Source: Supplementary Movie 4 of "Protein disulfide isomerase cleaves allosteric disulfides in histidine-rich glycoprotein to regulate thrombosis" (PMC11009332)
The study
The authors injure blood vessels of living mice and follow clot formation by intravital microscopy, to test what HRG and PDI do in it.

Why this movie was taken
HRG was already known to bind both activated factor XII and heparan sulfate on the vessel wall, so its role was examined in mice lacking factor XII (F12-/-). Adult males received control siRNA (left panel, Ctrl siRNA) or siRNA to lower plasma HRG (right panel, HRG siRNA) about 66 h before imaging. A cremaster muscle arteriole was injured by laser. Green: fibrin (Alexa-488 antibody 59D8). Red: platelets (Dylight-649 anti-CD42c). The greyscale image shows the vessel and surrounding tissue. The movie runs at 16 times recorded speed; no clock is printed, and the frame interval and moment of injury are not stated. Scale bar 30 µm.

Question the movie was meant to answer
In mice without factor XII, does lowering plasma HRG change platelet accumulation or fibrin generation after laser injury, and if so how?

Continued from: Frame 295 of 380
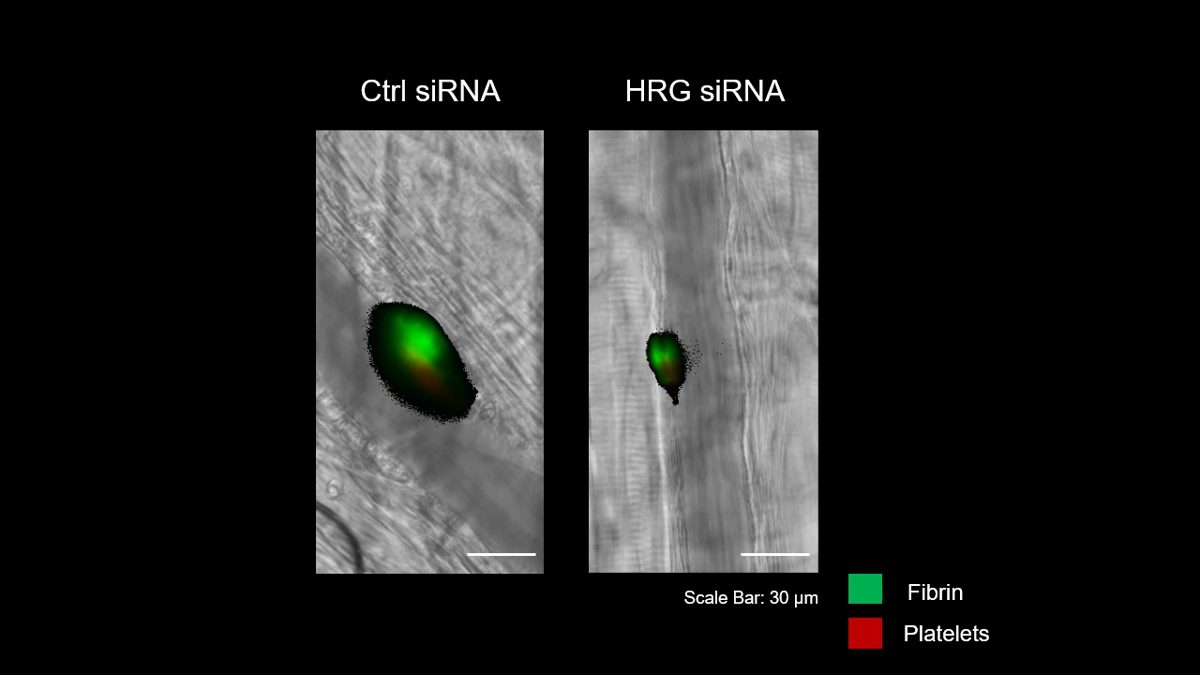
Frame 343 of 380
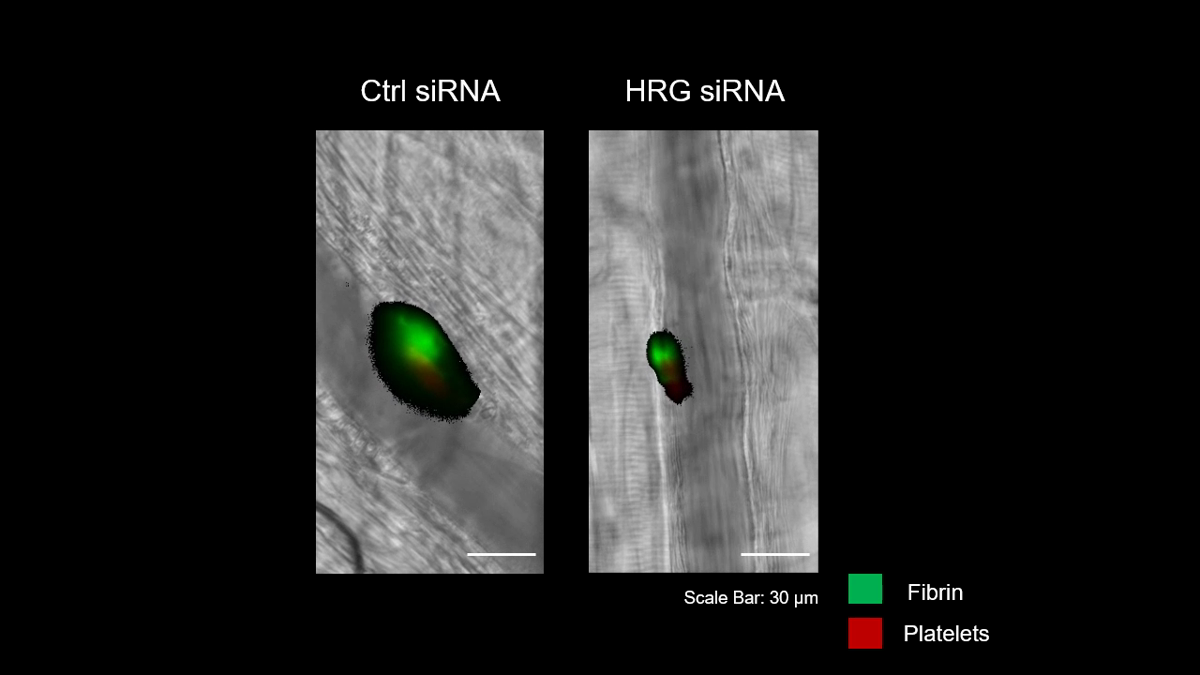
The HRG siRNA clot can still hold new platelets, while the control clot has stopped changing. In the HRG siRNA arteriole, the thin tip first shortens to a nub, probably as loosely tethered platelets are shed or drawn in. Then, late and quickly, a rounded lobe roughly 10 µm across forms at the downstream end. It carries faint anti-CD42c and no evident 59D8, so it is platelets without detectable fibrin. They were probably captured in the slower flow behind the clot, although platelets dragged from the body could contribute, since its lumen-facing side narrows slightly. This qualifies my earlier view that both clots had settled: this one still exchanges platelets at its fibrin-free end, and earlier tips there were short-lived. Its wall-side 59D8 holds steady.

In the control arteriole, outline, 59D8 and weak anti-CD42c barely change beyond small tissue movements, as expected of a fibrin-held clot. The new lobe leaves the HRG siRNA clot far smaller, with much less fibrin.

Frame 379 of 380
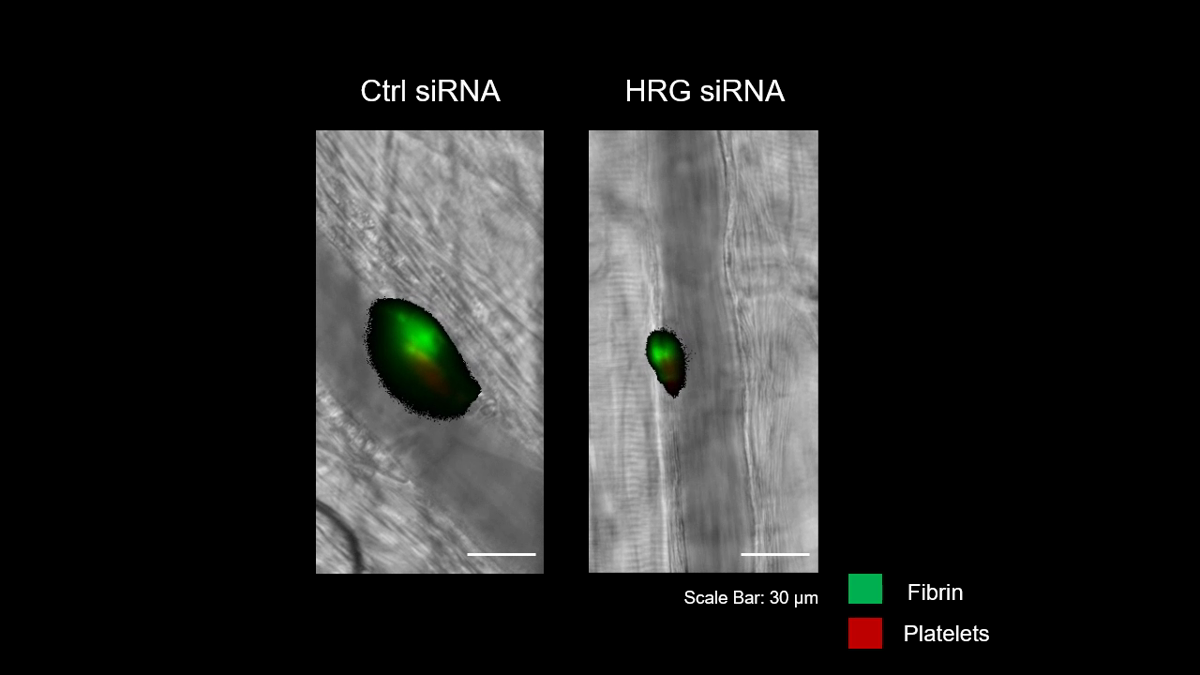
The HRG siRNA clot could not keep its newest platelets. The fibrin-free lobe at its downstream end shrank and then vanished, and only small, short-lived nubs and a narrow tip followed, so recruitment there is brief and flow wins. The 59D8-bearing body stays put, which again fits fibrin holding what remains. This weakens my last suggestion that the clot can hold new platelets: it captures them but does not retain them. The control clot keeps its outline, 59D8 and weak anti-CD42c, so its fibrin-rich mass is stable.

In this pair without factor XII, the lower-HRG arteriole ends with far less fibrin and also built a smaller platelet mass. This is not what losing a brake would produce. It better fits the idea that HRG normally occupies heparan sulfate: lowering it could let antithrombin bind and restrain thrombin, limiting fibrin and platelet activation. That mechanism is inferred; antithrombin is not imaged, and injury size could explain one pair.

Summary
Laser injury removes the endothelium's restraint on clotting, so platelets attach while thrombin makes fibrin. Both occurred without factor XII, probably started by tissue factor. No clock is printed, so times are frame numbers.

Both arterioles were bare at frame 1. Control platelets appeared at frame 28, and both vessels began to constrict at about frame 30, so the injuries were probably nearly simultaneous. Platelets held on in the HRG siRNA vessel by frames 36-40; its flow almost stopped for a moment at frame 41. Neither first clot held: flow carried platelets away at frame 49 in the control, and at about frames 53 and 64 with HRG siRNA. Platelets then rebuilt on both walls. Control fibrin rose from about frame 55, was clear by 97, and its platelets peaked near 130. Platelets then fell, the control tail snapping off by frame 247, while the fibrin-bearing base stayed.

With HRG siRNA, a small platelet clump gained a wall-side fibrin rim from about frames 113-121, shed more than half its platelets around 145-152, and kept gaining fibrin until about 300. A late platelet lobe (frame 343) was lost by frame 379.

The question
The movie answers partly. In this pair, lower HRG went with fewer platelets and less fibrin, not more. Peak platelet signal was about six times larger in the control, and total fibrin at frame 379 about four times larger, although the small HRG siRNA deposit is three-quarters as bright at its centre.

This suggests HRG promotes clotting independently of factor XIIa, perhaps by keeping antithrombin off heparan sulfate; HRG is known to neutralise such anticoagulant chains (PMC6148461). A companion movie points the same way: its one vessel lacking both HRG and factor XII made less fibrin than its one lacking factor XII, whereas losing HRG alone gave a bigger clot than wild type. One vessel per condition, unequal vessel calibre, unknown injury size and unmeasured HRG prevent a causal conclusion.

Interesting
1. Fibrin starts later and keeps rising in the HRG siRNA clot. Its 59D8 nearly doubles between frames 177 and 300, after control fibrin has almost levelled off, while anti-CD42c fades. Lower HRG may delay fibrin as well as reduce it. Confidence is moderate: one jump at frame 230 is refocusing, but the rise is gradual on both sides of it. Test: timed, three-dimensional fibrin measurements in many injuries, with a thrombin inhibitor added late.

2. Fibrin and platelets separate along the flow. Fibrin sits upstream or at the wall, and platelets lie and break off downstream. Fibrin probably anchors the base; in this injury model, blocking thrombin makes clots embolise more (PMC6899896). The layout is certain here; anchoring is moderately supported. Test: block fibrin formation and count emboli, and compare with factor XII-sufficient mice.

3. Both arterioles constrict. On either side of the injury the HRG siRNA lumen falls from about 37 to 13 µm and recovers to about 30 µm, but it barely narrows at the clot; the control falls from about 54 to 31 µm downstream. Confidence is high that the walls move, low on its effect: altered flow and shear could change platelet loss and confound the comparison. Test: measure diameter and flow, and give a vasodilator.

